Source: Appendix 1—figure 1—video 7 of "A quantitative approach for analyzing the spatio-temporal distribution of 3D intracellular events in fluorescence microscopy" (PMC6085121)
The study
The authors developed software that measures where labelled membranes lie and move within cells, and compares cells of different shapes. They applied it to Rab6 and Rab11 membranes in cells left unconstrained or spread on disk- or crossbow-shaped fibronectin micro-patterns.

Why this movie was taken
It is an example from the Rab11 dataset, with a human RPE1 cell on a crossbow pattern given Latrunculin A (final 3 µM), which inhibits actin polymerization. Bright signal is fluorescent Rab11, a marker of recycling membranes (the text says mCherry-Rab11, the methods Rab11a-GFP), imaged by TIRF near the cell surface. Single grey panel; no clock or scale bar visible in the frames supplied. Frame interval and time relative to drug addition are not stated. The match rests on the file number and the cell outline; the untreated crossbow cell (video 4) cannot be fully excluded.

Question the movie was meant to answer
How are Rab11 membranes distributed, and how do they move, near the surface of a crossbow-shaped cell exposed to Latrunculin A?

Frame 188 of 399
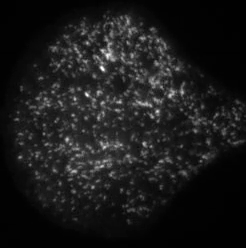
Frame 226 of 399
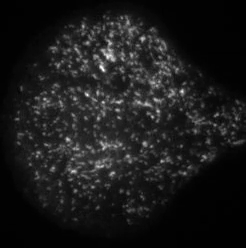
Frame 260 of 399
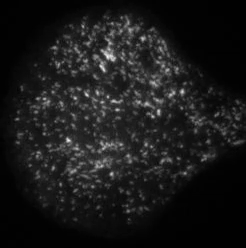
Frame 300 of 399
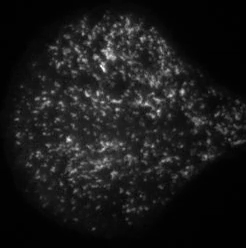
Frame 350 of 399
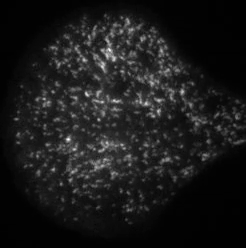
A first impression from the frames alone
A long-lived Rab11 stalk loses its link to one compartment and joins the neighbouring row. Seen: the stalk stays on one path from about frame 20. Its link to the bright spot fades, briefly recovers around frames 284-293, and is lost by about 318-326. The outer part stays bright and lies end to end with the next bar at frames 329-375. Known: recycling tubules are pulled by microtubule motors and cut by machinery that often needs branched actin. Inference: this may be slow scission at the neck followed by handover of the membrane to another compartment, so the pool is repartitioned with little long-range movement. The temporary recovery of the neck suggests a failed or reversible thinning. Membrane continuity is not proven; a tilt of the neck out of the TIRF layer could mimic it.

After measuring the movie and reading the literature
Apparent membrane link is mostly blur between spots
In one drug-treated cell a tiny rod of recycling membrane drifted about a third of a micrometre from one bright spot to the next, and the fading, recovering and lost link between them followed how far apart the two objects were, so no cutting or handing over of membrane is shown.

Recycling endosomes marked by Rab11 can send out tubes that are pinched off. The first reader thought that a tube in one Latrunculin-treated cell was slowly cut from one compartment, with a failed attempt on the way, and handed to its neighbour. The test that most directly challenges that reading came out against it: the link's brightness follows the distance between the two objects.

The brightness changes are real. The movie is the cell of Appendix 1-figure 1g, each image stored twice, with little drift and no global dimming. Between the bright spot and the rod, the dimmest point falls from 104 grey levels to 67, rises to 79 at frames 280-304, and drops to 52 by 320-348, against noise of 2.6. The far gap fills from 60 to 126.

But the rod was not holding still. Fitted centres show it retreating from the spot from 8.1 to 9.9 px, returning to 9.5 px exactly during the 'recovery', then leaving to 11.2 and 12.8 px. Neck brightness and distance correlate at -0.96, and their changes at -0.85 up to frame 320. Two blurred bodies with no neck between them, fitted without the neck pixels, predict 65.1 and 77.5 in the two periods where 66.6 and 76.6 are seen. The 'failed thinning' therefore needs no neck. Only before about frame 200 is there possibly extra light, 21 levels in one fit and 4 in another, so an earlier bridge remains open.

The join is the other half of the same movement: a short rod leaving one spot meets the next. That partner is a small spot, not the long bar, and a third neighbour stayed partly linked throughout. Summed signal gives no sign of a packet leaving the bright spot.

Such changes are not special to this cell. Links come and go in four of four Rab11 movies measured, two of them untreated. Split-and-join triples exceed shuffled timing in this movie at only two of four threshold settings, and in none of the other three. Loss with a rebound occurred in 2 of 577 pairs here and 1 of 161 in the untreated crossbow cell.

What moves the rod, whether it was ever joined, whether it fuses, and any effect of the drug are untested. Bleaching, depth imaging and a known time step would be needed. The paper plots reduced directed motion (Fig 7) and no links. Pinching of Rab11 tubules and long contacts are described in PMC9359993. This is a single ordinary example of short-range movement, with an optical explanation for its most interesting feature.

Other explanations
(1) A real tube, too thin to exceed the blur, that stretches and is cut at about v306-320: about 20%. For: the distance jumps from 9.3 to 11.1 px between v308 and v324 as the signal is lost, and a bridge may exist before v200. Against: no excess light in the neck at v240-304; the recovery needs no failed cut; the spot shows no packet leaving at separation.
(2) The neck tilts out of the TIRF layer: about 10%. For: +/-4 px sideways some signal remains (62-70). Against: lateral distance already explains the dimming.
(3) Handover by fusion with the next spot: about 5%, a further step on top of (1). Contact below resolution looks the same; summed signal of stalk plus next spot rises from about 5.0k to 6.1-6.4k late, which is not conservation.
(4) Drift, focus, bleaching, compression: <5%.

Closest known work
Nearest, opened in passages: PMC9359993. HeLa and worm cells: Rab11 vesicles make kiss-and-run contacts with SNX1 compartments, Rab11 tubules pinch off, and repeated failed fission is proposed. Same: long contact between a Rab11 body and a neighbour, then separation. Differs: two colours, identified partners, timed in seconds, no Latrunculin. Left as new here: nothing established; only one unlabelled example. 
PMC9274145 (opened in passages): neck actin defines late endosome bud fission; actin spread, not loss, stalls it. 
Abstract only: PMC3091875 (tubular endosome fission, dynasore), PMC8353527 (LITAF and tubule scission), PMC3098849 (actin drugs and early endosomes).

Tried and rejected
My first reading, that the neck faded while the body stayed still, failed: its end positions came from a brightness threshold, and the fit shows steady retreat. Ordinary fission at even odds is therefore dropped. The peak-pair detector found this case (split 162, join 163 in real frames), but its thresholds were set with the case in mind, so it is not an independent confirmation. Excess of handovers in main depends on thresholds (earlier p 0.05-0.11), and the shuffle does not model crowding. Sideways search weakened the 'complete' loss. Persistence differs between movies but time steps are unknown, so it is no drug evidence.

